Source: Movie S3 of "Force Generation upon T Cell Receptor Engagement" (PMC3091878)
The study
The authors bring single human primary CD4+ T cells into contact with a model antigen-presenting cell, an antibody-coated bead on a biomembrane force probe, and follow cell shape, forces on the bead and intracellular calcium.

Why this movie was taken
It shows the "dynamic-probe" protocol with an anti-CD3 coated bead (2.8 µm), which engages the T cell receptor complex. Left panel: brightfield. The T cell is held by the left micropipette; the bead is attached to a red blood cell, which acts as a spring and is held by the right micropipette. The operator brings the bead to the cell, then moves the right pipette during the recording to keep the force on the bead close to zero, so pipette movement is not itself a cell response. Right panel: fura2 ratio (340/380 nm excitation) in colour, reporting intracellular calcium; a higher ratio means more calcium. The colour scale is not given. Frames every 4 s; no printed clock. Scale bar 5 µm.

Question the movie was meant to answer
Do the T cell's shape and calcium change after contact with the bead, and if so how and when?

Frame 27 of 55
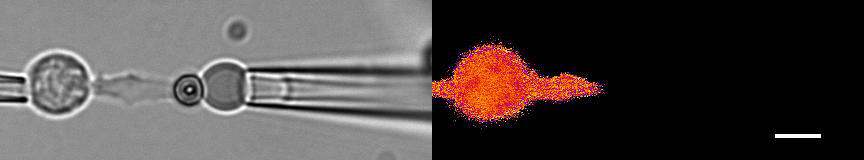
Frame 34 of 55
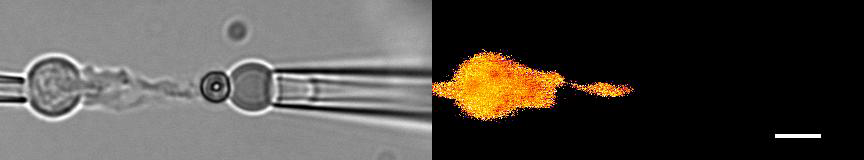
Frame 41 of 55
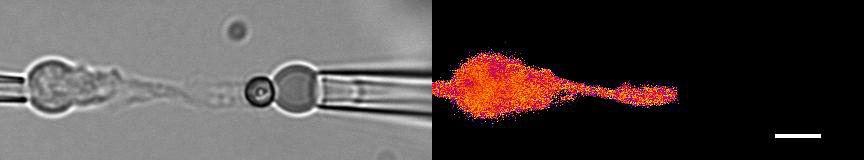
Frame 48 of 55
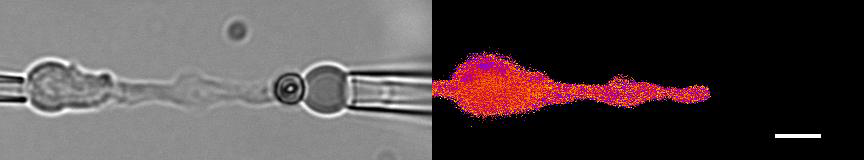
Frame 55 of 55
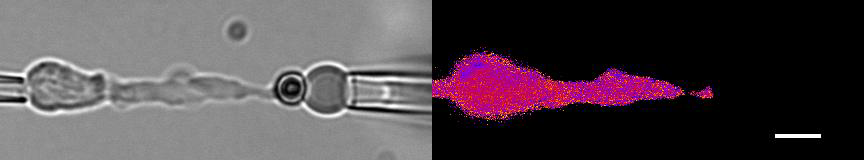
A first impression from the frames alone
Swelling formed at the bead appears to become the bulge that travels back toward the body, with a new thin tip behind the bead. The dye-filled pocket beside the bead (frames 33-36) grows into a column (38-45). Its proximal shoulder seems to become the mid-protrusion bulge, which drifts toward the body while the bead advances or stalls. An earlier wide, ruffled base (27-36) also moved back and joined the granular body. A second thin segment then forms behind the bead (48-55), resembling the thin stretch of frames 30-34. The cell may therefore build the protrusion in repeated units, each filling near the engaged receptors and being carried rearward, and not as one continuously growing column. The repeat and bulge movement are seen; identity of pocket and bulge, and actin as the conveyor, are inferred. Only about two cycles are visible in one cell.

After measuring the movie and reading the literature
Swelling beside the bead is left behind
In one cell filmed with a calcium dye and one filmed with an actin label, the long arm that a T cell pushes out swells next to the bead, the bead is then pushed on ahead leaving the swelling behind, and a narrower stretch lies between the two.

First, what failed. The idea that the arm is assembled from repeated units that are carried back needs a second cycle and clear rearward travel. Neither was established: rearward conveyance of a swelling by more than about 1 µm along the arm was seen in none of five other movies, and a regular cycle in none of six cells.

In the one S3 cell the main sequence holds. A dye-filled pocket lies beside the bead from frame 32 and joins, without a break in the width kymograph, to the mid-arm bulge. At first the swelling does not travel: its rear shoulder stays put in frames 36-41 while the dye tip advances about 4 µm. From frame 44 it drifts back by 16 px, of which 3 px are movement of the cell body, leaving roughly 0.03 µm/s. It nearly doubles in width and a clear dome rises on it, so it is partly made on the spot. Beside the bead, an already filled column narrows from 19 to 4 px. The pipette had stopped by frame 47 and the probe was being compressed, so operator stretching is a poor cause for this neck; axial squeezing may help the bulge.

The first thin stretch, frames 29-33, is doubtful as a counterpart. It falls at high calcium, when the displayed mask shrinks on the body too, and brightfield shows a broad ruffled arm.

S6, with an actin label, is the only other movie with a similar shape. From frame 66 a swelling forms at the bead, becomes actin-rich and is left behind as a narrower tip extends. Measured along the arm it moved back only 0.9 µm, so my earlier 2 µm was mostly sideways swing. An earlier bulb in the same cell moved forward and dissolved. S5 is partial; S1, S2 and S4 do not show it.

I therefore favour a plain account: filling at the contact, bead pushed on, slow retraction of the shaft, perhaps local contraction. Actin flow as the carrier is inferred. It is plausible since actin is at the tip before the base in S6, but separate assembly at the base would look alike.

The paper prints these shapes in Figures 2B and 6A without comment; its fixed arm in Figure S5 is an even actin tube. The nearest opened paper reports rearward actin movement in T cells at targets, about ten times faster. What remains new is a shape history in two cells.

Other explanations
1. Local contraction, bleb, or axial squeezing of the shaft makes the bulge (about 30%, can coexist). For: dome from f46-48; bulge grows while the neck narrows; the probe was compressed by 0.5 µm in f47-51 as the bulge widened from about 29 to 36 px. Against: shoulder present from f36; widening starts before f47 and goes on after f51.
2. Discrete repeated units conveyed back (first reader; about 10%). For: S6 shows two tip swellings. Against: the first one went forward and dissolved, the second hardly moved; the two S3 thin stretches are not shown to be the same event.
3. Display artefact. Likely contributes to the f29-33 gap and possibly to later growth of dye area. It does not explain the bulge, which brightfield also shows, or a neck that narrows as calcium falls.
4. Operator stretching the arm. The pipette was stepped back until f47, so it may shape the arm before then. Necking after f47 happens with the pipette still and the probe compressed, then only slightly relaxed, which argues against stretching as its cause.

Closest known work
Nearest: PMC4448150 (passages opened). Cytotoxic T cells with Lifeact make projections at the target, and actin structures move rearward at a mean 0.31 µm/s. Same: T cell, actin-rich projections at a target, rearward movement. Differs: synapse between cells, no long arm, no swelling left behind, about ten times faster than the drift here.
PMC3305346 (passages opened). Dictyostelium curvature waves start with protrusion at the front and go rearward in non-adherent parts, about 35 µm/min; absent in non-adherent myosin II null cells. Same: front-born shape feature going back. Differs: amoeba, much faster.
Abstracts only: PMC4558574 (rearward motor aggregates in protrusions), PMC2912367 (T cell synapse flow), PMC3029235 (neutrophil protrusion to zymosan).
Left as new: only the shape history of a long TCR-induced arm, swelling then neck beside the bead, in 2 cells.

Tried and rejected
My earlier S6 figure of about 2 µm rearward travel, from projection on the horizontal axis, is withdrawn: along the arm it is 0.9 µm. My earlier statement that the probe was pulled back through f51 is corrected to f47. Stage drift and repeated frames rejected. Automated brightfield width failed on the faint lamella visible by eye and is not used. S6 intensities come from decoded display colours and the display background rises with time, so actin amounts are only relative. Inhibitor tests and a dual actin/membrane recording cannot be run on these data.

